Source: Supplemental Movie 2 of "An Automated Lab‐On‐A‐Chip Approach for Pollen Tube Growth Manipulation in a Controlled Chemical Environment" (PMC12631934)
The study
The authors grow single lily (Lilium longiflorum) pollen tubes in a microfluidic chip. Grains germinate in a loading area, and tubes pass through narrow growth fingers into a main channel about 400 µm wide, where media with different calcium concentrations flow side by side.

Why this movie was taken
It is a manually operated example, without automated control. The middle stream carries germination medium with 130 µM Ca2+ (the standard concentration); the two side streams carry the same medium with 7.5 mM Ca2+. An operator changes the relative flow rates with a syringe pump to place a stream boundary at the tube tip; total flow is held constant, within 6-10 µL/min. Single brightfield view, no dye or fluorescent marker; boundaries between streams are visible as faint lines because the media differ in refractive index. The movie opens with a title card and plays at 90x real speed; experiments were recorded at one frame every 3-5 s. Scale bar 100 µm.

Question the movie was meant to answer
How does the growing tube behave when its tip meets the boundary between the two calcium concentrations?

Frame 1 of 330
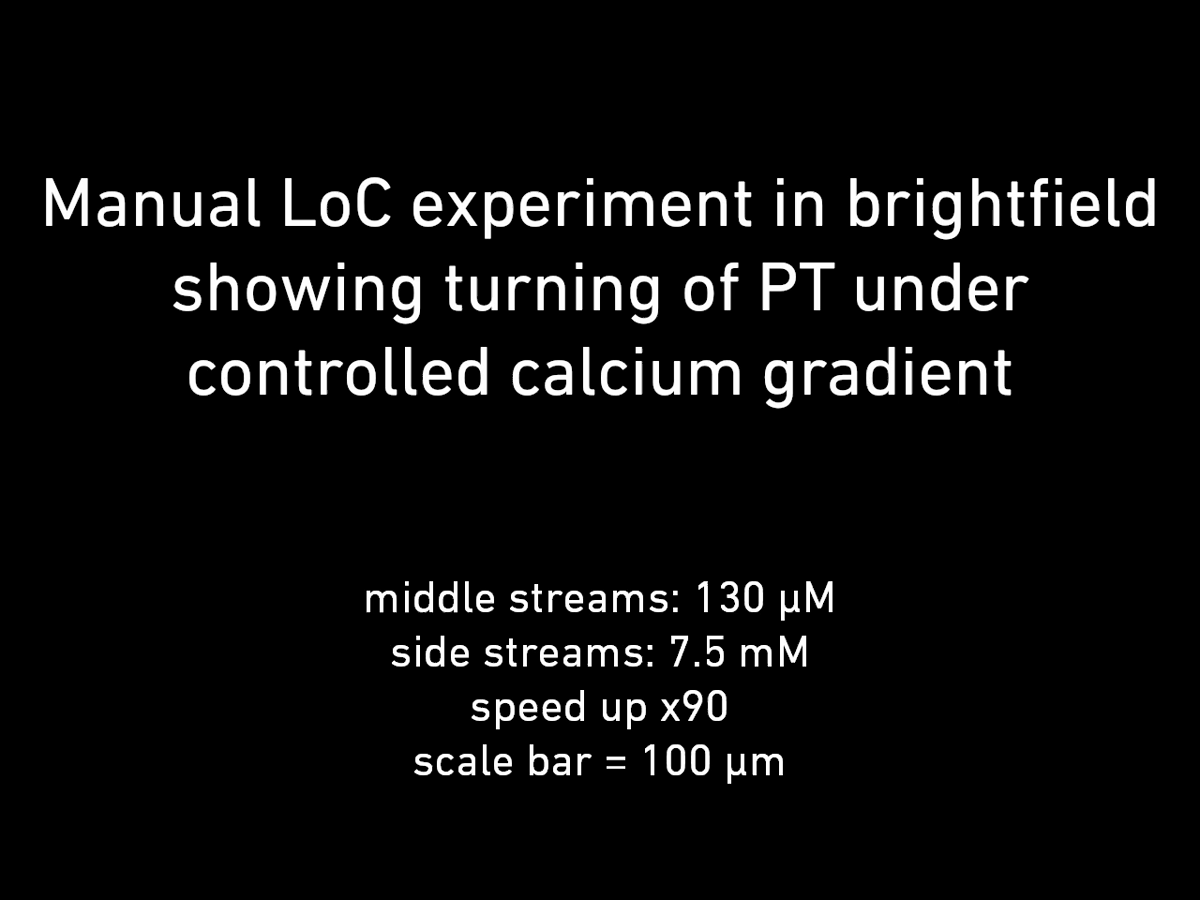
A lily pollen tube is a single cell that elongates only at its dome-shaped tip, where secretory vesicles, delivered along actin, fuse and supply membrane and pectin. In other work on lily tubes, calcium enters at the apex and maintains a steep cytosolic gradient that, with ROP GTPase signalling, helps set where actin turns over and exocytosis is focused. Calcium also acts outside the membrane: it crosslinks de-esterified pectin and stiffens the wall, while turgor drives expansion of whichever wall region yields most. In the plant, this steerable tip carries the sperm cells through the pistil to an ovule.

The experiment will expose opposite flanks of one tip to 130 µM and 7.5 mM calcium, a nearly 60-fold difference. A tube could bend toward high calcium if extra influx biases secretion to that flank, or away from it if stiffening or excessive calcium slows that flank; it could also stall, burst or grow straight through. Brightfield can show the path and growth rate, but not calcium itself.

No cell is visible yet: the frame is a title card giving the stream concentrations and 90x speed. Its mention of turning is the authors' summary, without a direction, so the tube's state and response remain to be seen.

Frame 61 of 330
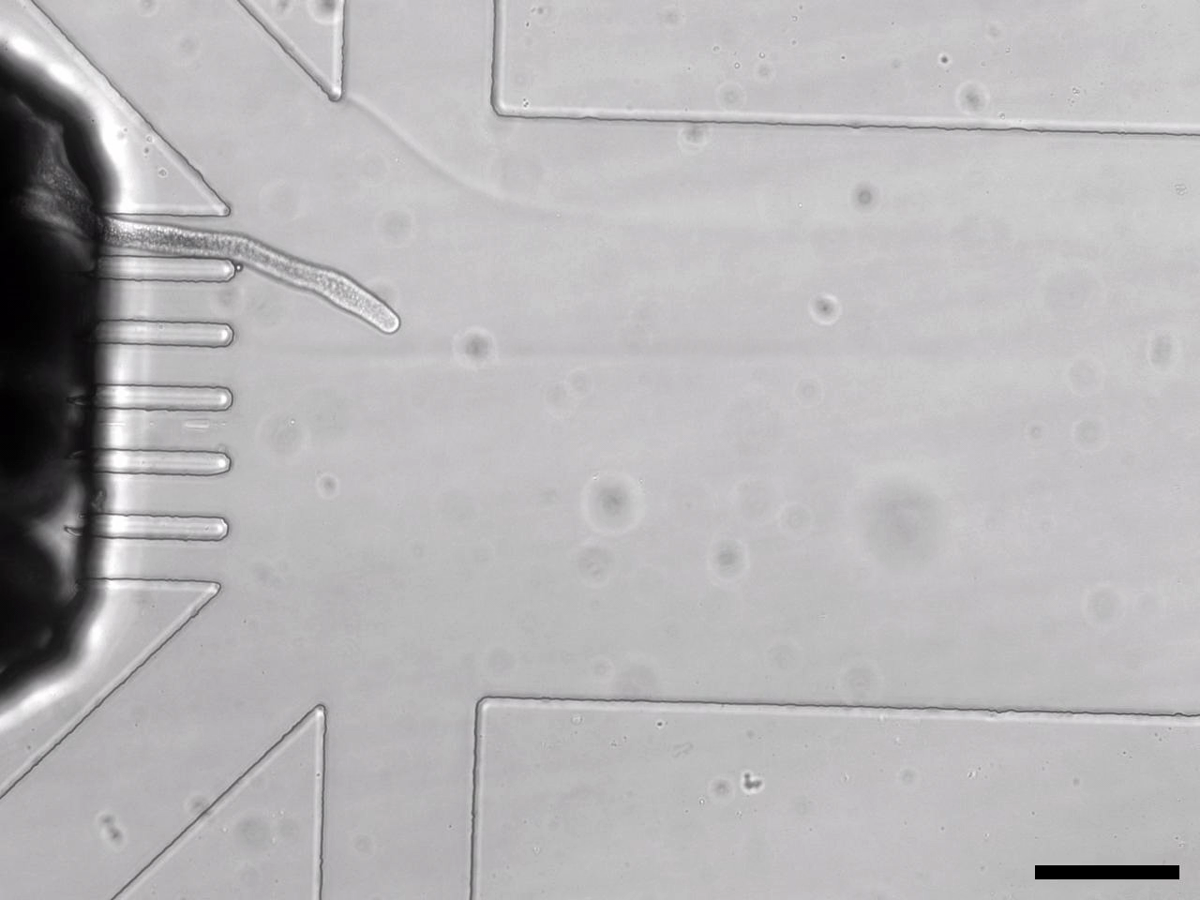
The tube has left its growth finger, and about 130 µm of it now lies in the open channel. Growth itself has not yet been observed, because the previous frame was the title card. The cell looks intact and equipped for tip growth: an even shank about 15-20 µm wide, packed with granular cytoplasm, ends in a smooth dome that looks slightly clearer. Such a cap usually means small vesicles gather there while larger organelles are excluded.

Wall behind a growing tip sets and hardly expands, so the shank preserves a steering history: a bend toward mid-channel at the finger's exit, slight straightening, then another bend. These need not be calcium responses, since loss of wall guidance or flow from the adjacent inlet could also deflect the tube.

A boundary curves from the inlet divider, well away from the tip, so the apex probably sits in 130 µM calcium. A fainter mid-channel line near the tip is probably the other edge of that stream, with 7.5 mM calcium beyond it: its contrast mirrors that of the first boundary, and no line leaves the opposite divider. Calcium itself is not imaged, so this remains an inference.

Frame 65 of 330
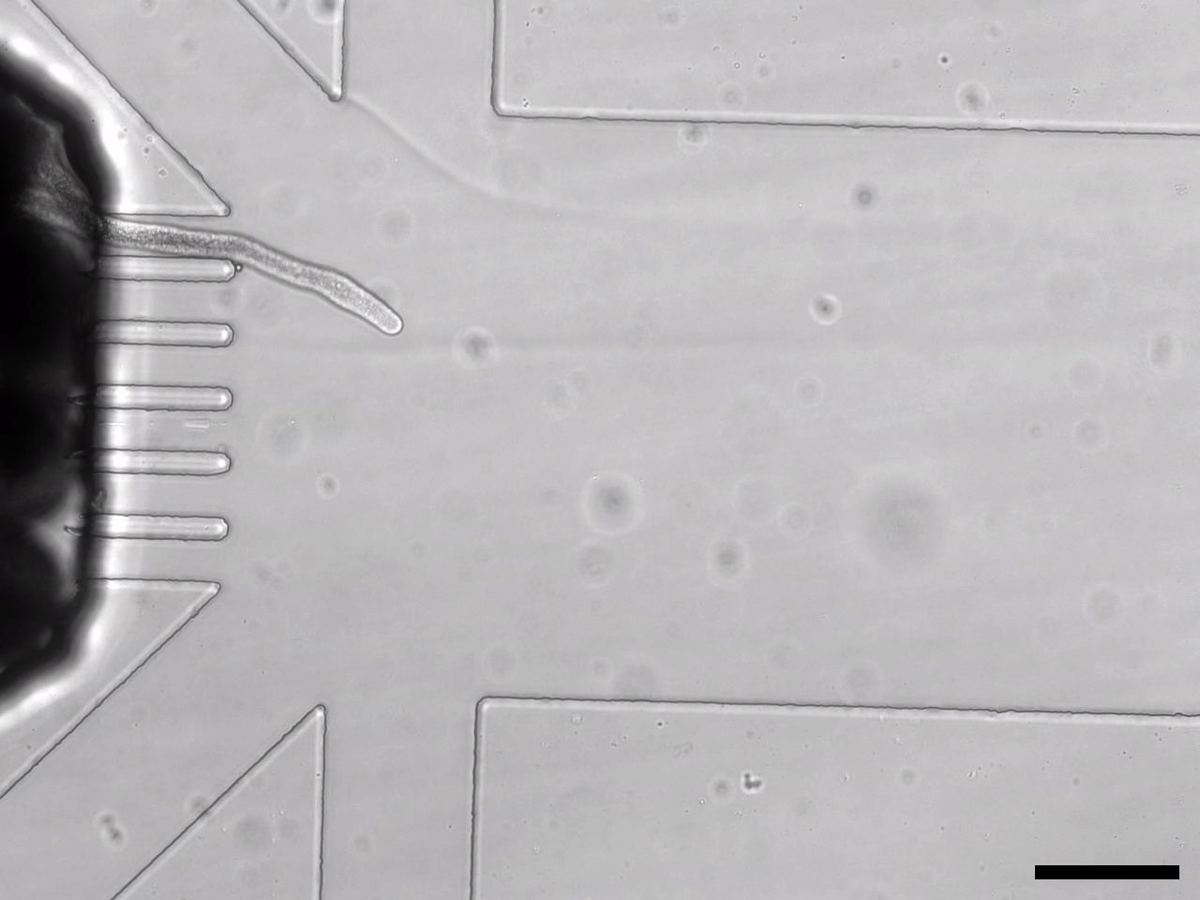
The tube is alive and growing: its dome advances about 2-3 µm over the four frame steps, while the bends behind it stay fixed. This is the first direct sign of tip growth, with new wall added at the apex and the shank already set. If each frame represents one 3-5 s recording step, the rate is roughly 0.1-0.2 µm/s, within the range known for healthy lily tubes [PMC6092427], though such a small displacement makes this only an estimate. Granules in the shank rearrange between frames, consistent with the actin-myosin streaming that carries vesicles to the tip, and the dome stays smooth and slightly clear.

The apex keeps its heading, so no turn has begun. The faint line ahead of it shifts a few micrometres toward the tube, probably because the flow balance changed, but does not clearly touch the dome. The tip has therefore probably not yet met high calcium, and this is best read as baseline growth.

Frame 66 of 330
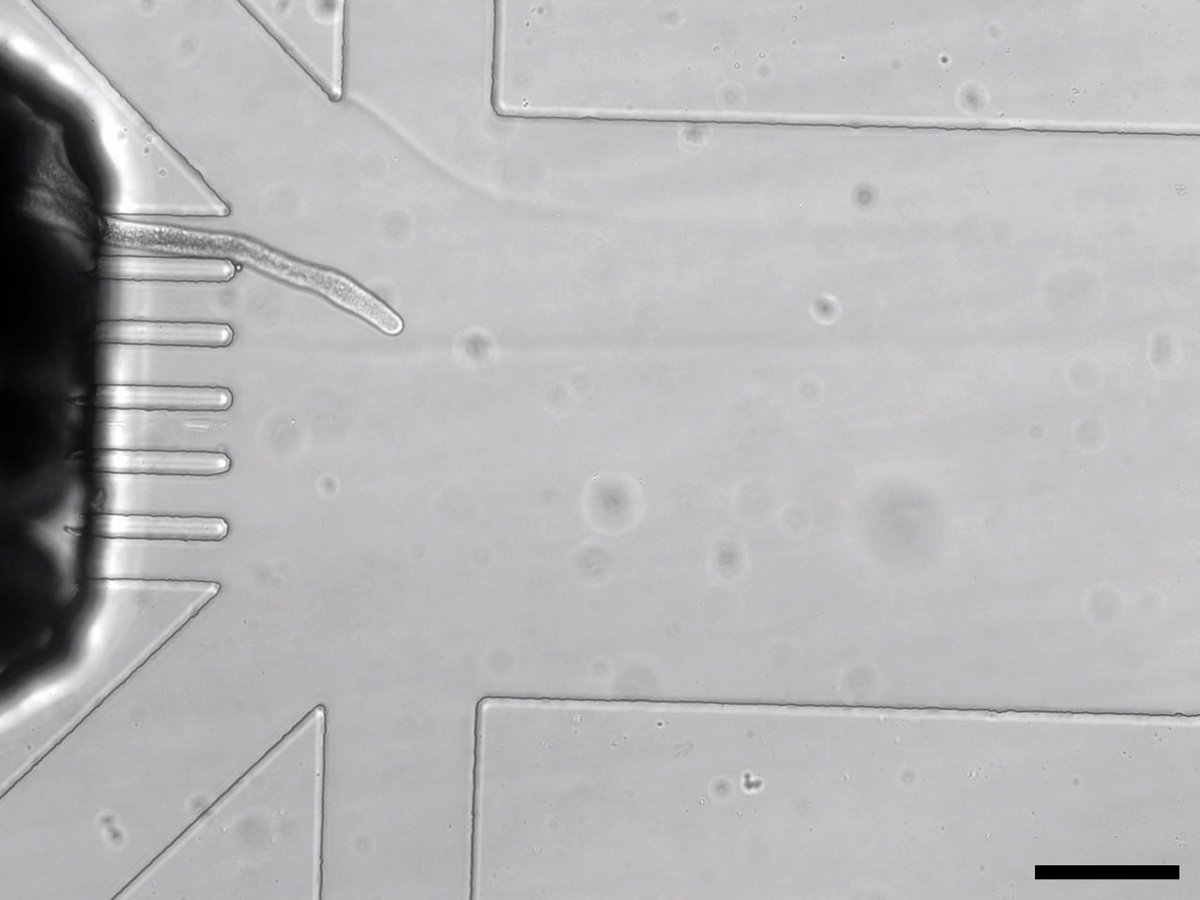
The tube shows no resolvable change in length, heading or shape over this single step. That does not mean it has paused: at the 0.1-0.2 µm/s estimated earlier, the apex would add only about 0.3-1 µm in 3-5 s, roughly one pixel or less. Lily tubes are also known to grow in pulses lasting tens of seconds, so one interval cannot separate a slow phase from steady growth.

The granular texture of the shank differs slightly, compatible with continued cytoplasmic streaming, while the dome remains smooth and intact. The cell therefore gives no sign of bursting, swelling or reorienting its growth site. The faint line still lies just beyond the apex without clearly reaching it, so a calcium difference across the tip has not been demonstrated, and this remains baseline behaviour.

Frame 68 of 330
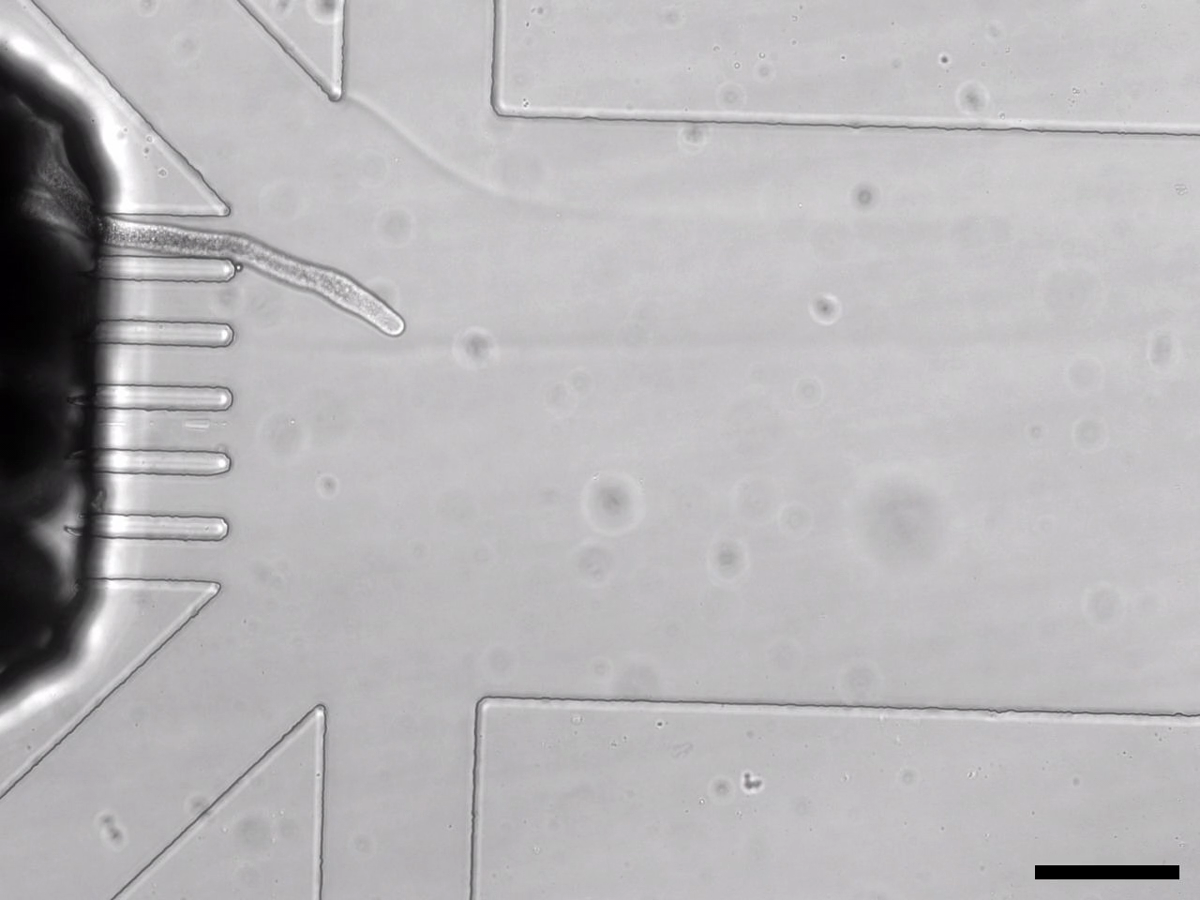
The tube keeps growing along its existing heading. The dome has advanced by roughly 1-2 µm over two frame steps, close to the limit of what can be resolved but in line with the earlier 0.1-0.2 µm/s estimate if each step is 3-5 s. This makes a sustained pause after the previous frame less likely, though it cannot show whether growth is steady or pulsed.

The bends in the shank hold their positions and the dome stays symmetrical, so new wall is still being added around the same axis. Secretion is probably still centred on the apex, with neither flank yielding or stiffening visibly more than the other. The boundary from the inlet divider remains well away from the cell, and the faint mid-channel line still lies just beyond the tip, so the movie has yet to show a clear calcium challenge or a turning response.

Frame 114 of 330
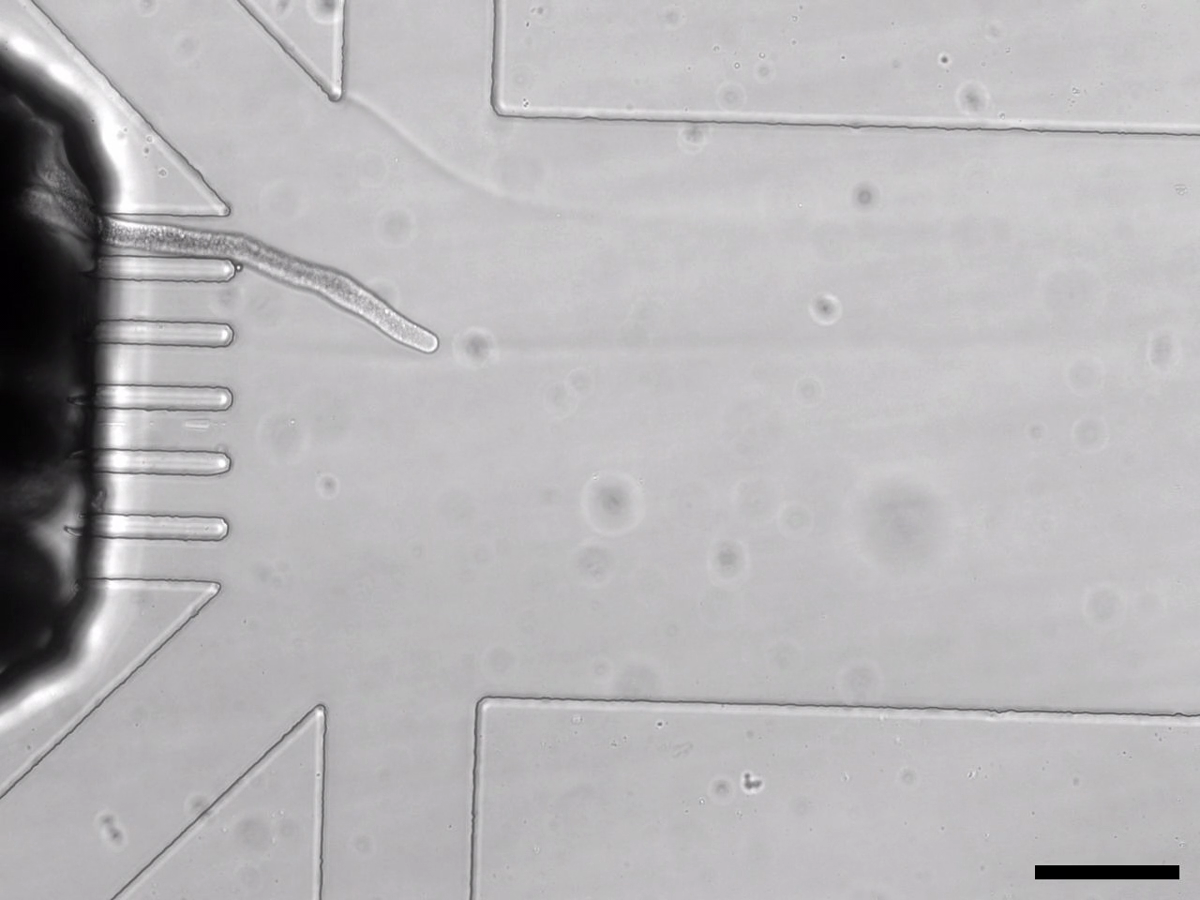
The tube has sustained tip growth and now meets the mid-channel line. It has added about 26 µm of new cell since the previous frame, which at 3-5 s per frame averages 0.11-0.19 µm/s, close to the 0.16 µm/s mean reported for lily tubes [PMC6092427], although an average would hide pulses. The older bends keep their shape, and the new shank emerges at about the same width behind a smooth, slightly clear dome. Vesicle delivery, wall setting and turgor therefore seem to stay in balance, with no swelling or stall.

The encounter is partly the flow's doing. The line first retreated about 14 µm (to about frame 100), then swung back until it lay level with the centre of the dome by frame 113. The inlet-divider boundary shifted in step, so the flow balance changed, by operator or pump. From about frame 108, as the line arrived, the newest segment began to angle, by roughly 10° so far, toward the downstream direction and away from the line. A slightly shifted exocytosis zone could cause this, but so could normal wandering or flow. If 7.5 mM calcium lies beyond the line, one flank of the tip has just entered the gradient.

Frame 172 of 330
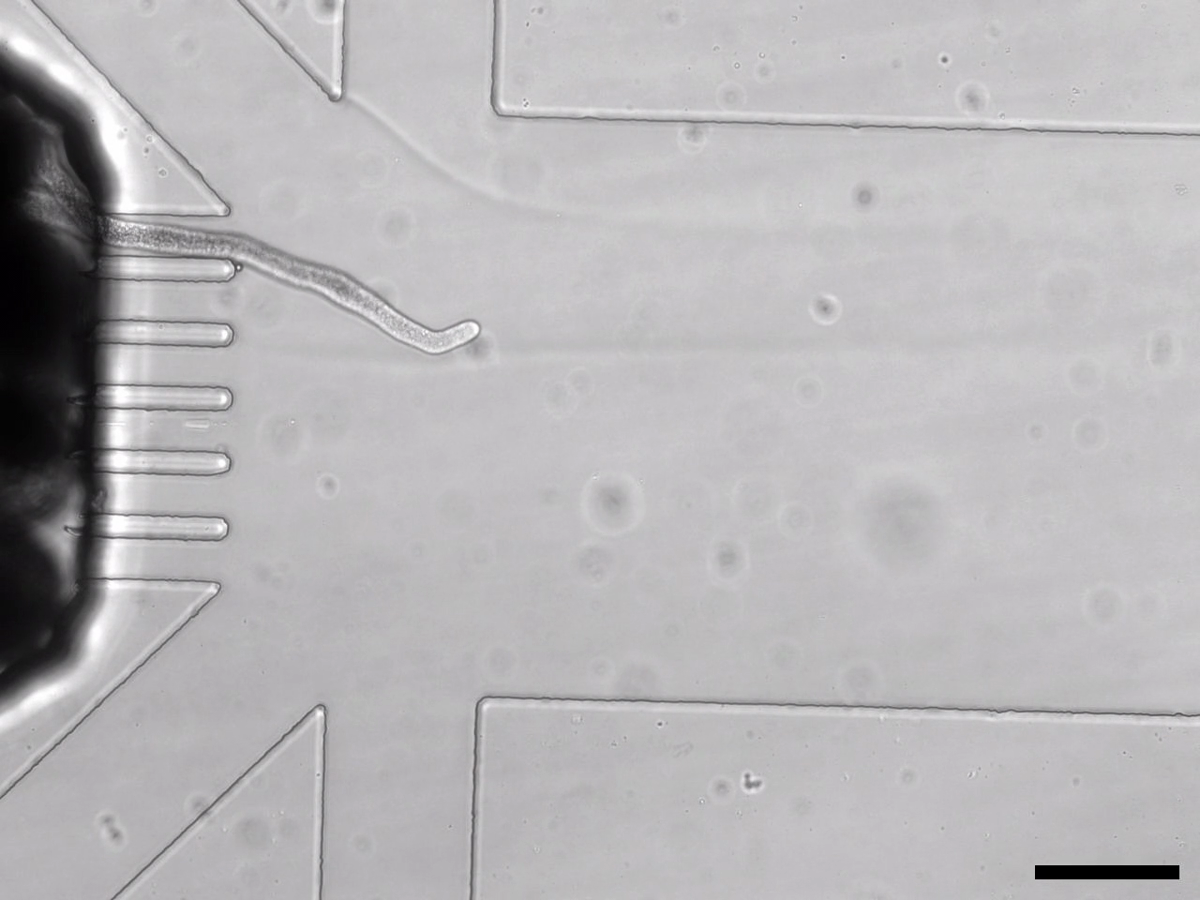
The tube has reoriented its growth site: the new segment swings roughly 55-60° from the shank's old axis, away from the mid-channel line and back toward the side it came from. Most of the swing was complete by about frame 133, within 1-2 min of the line reaching the dome. The smooth curve behind an intact dome suggests that the exocytosis zone moved progressively toward the flank facing away from the line. In tubes turning toward ovule attractants, active ROP is known to shift to the new growth site before the turn [PMC5698331].

The tube added about 30 µm, or 0.10-0.17 µm/s at 3-5 s per frame. Growth dipped by roughly a quarter for less than a minute or so during the sharpest bending, about frames 116-130, then recovered nearly fully, so the tip did not stall. An ordinary pulse trough could contribute to that dip.

As the apex left the line it grew nearly straight. Near the end of this interval, around frame 170, the line swung back until it was again level with the dome's outer flank. If 7.5 mM calcium lies beyond it, the turn is avoidance, perhaps because stiffer pectin or excess influx suppressed growth on that flank. Brightfield cannot separate these, and flow or spontaneous wandering remains possible.

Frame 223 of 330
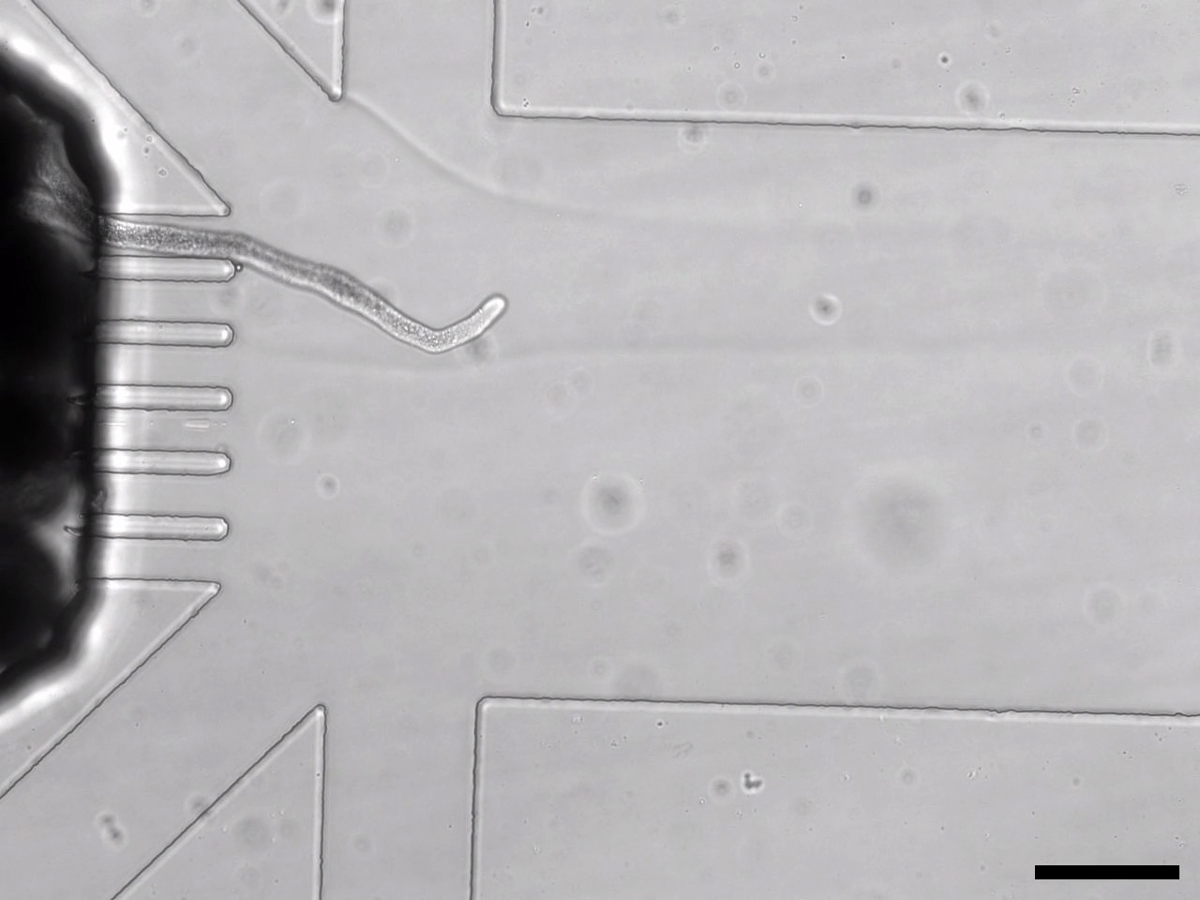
The tube keeps growing and turns a second time, 15-20° more steeply away from the mid-channel line. Most of this turn comes early, between about frames 172 and 190, just after the line had swung back to the level of the dome's outer flank. Once the line retreated again, the heading held nearly constant from about frame 205. A renewed brush with the boundary is therefore a more economical explanation than a steering bias retained from the first turn. However, a small particle stuck to the opposite flank of the dome at about frame 177, and its touch cannot be excluded. That particle was soon left behind on the shank, showing directly that wall laid down at the dome is set as the tip moves on.

The tube added about 25 µm, or 0.10-0.16 µm/s at 3-5 s per frame. It grew modestly slower than before through most of the interval, then sped up again. The dome is intact and now about 35 µm from the line. If that line marks 7.5 mM calcium, the tube has withdrawn into the 130 µM stream, which supports avoidance. The apex now heads toward the boundary from the inlet divider, still roughly 70 µm away; meeting it would test whether turning repeats in the opposite direction.

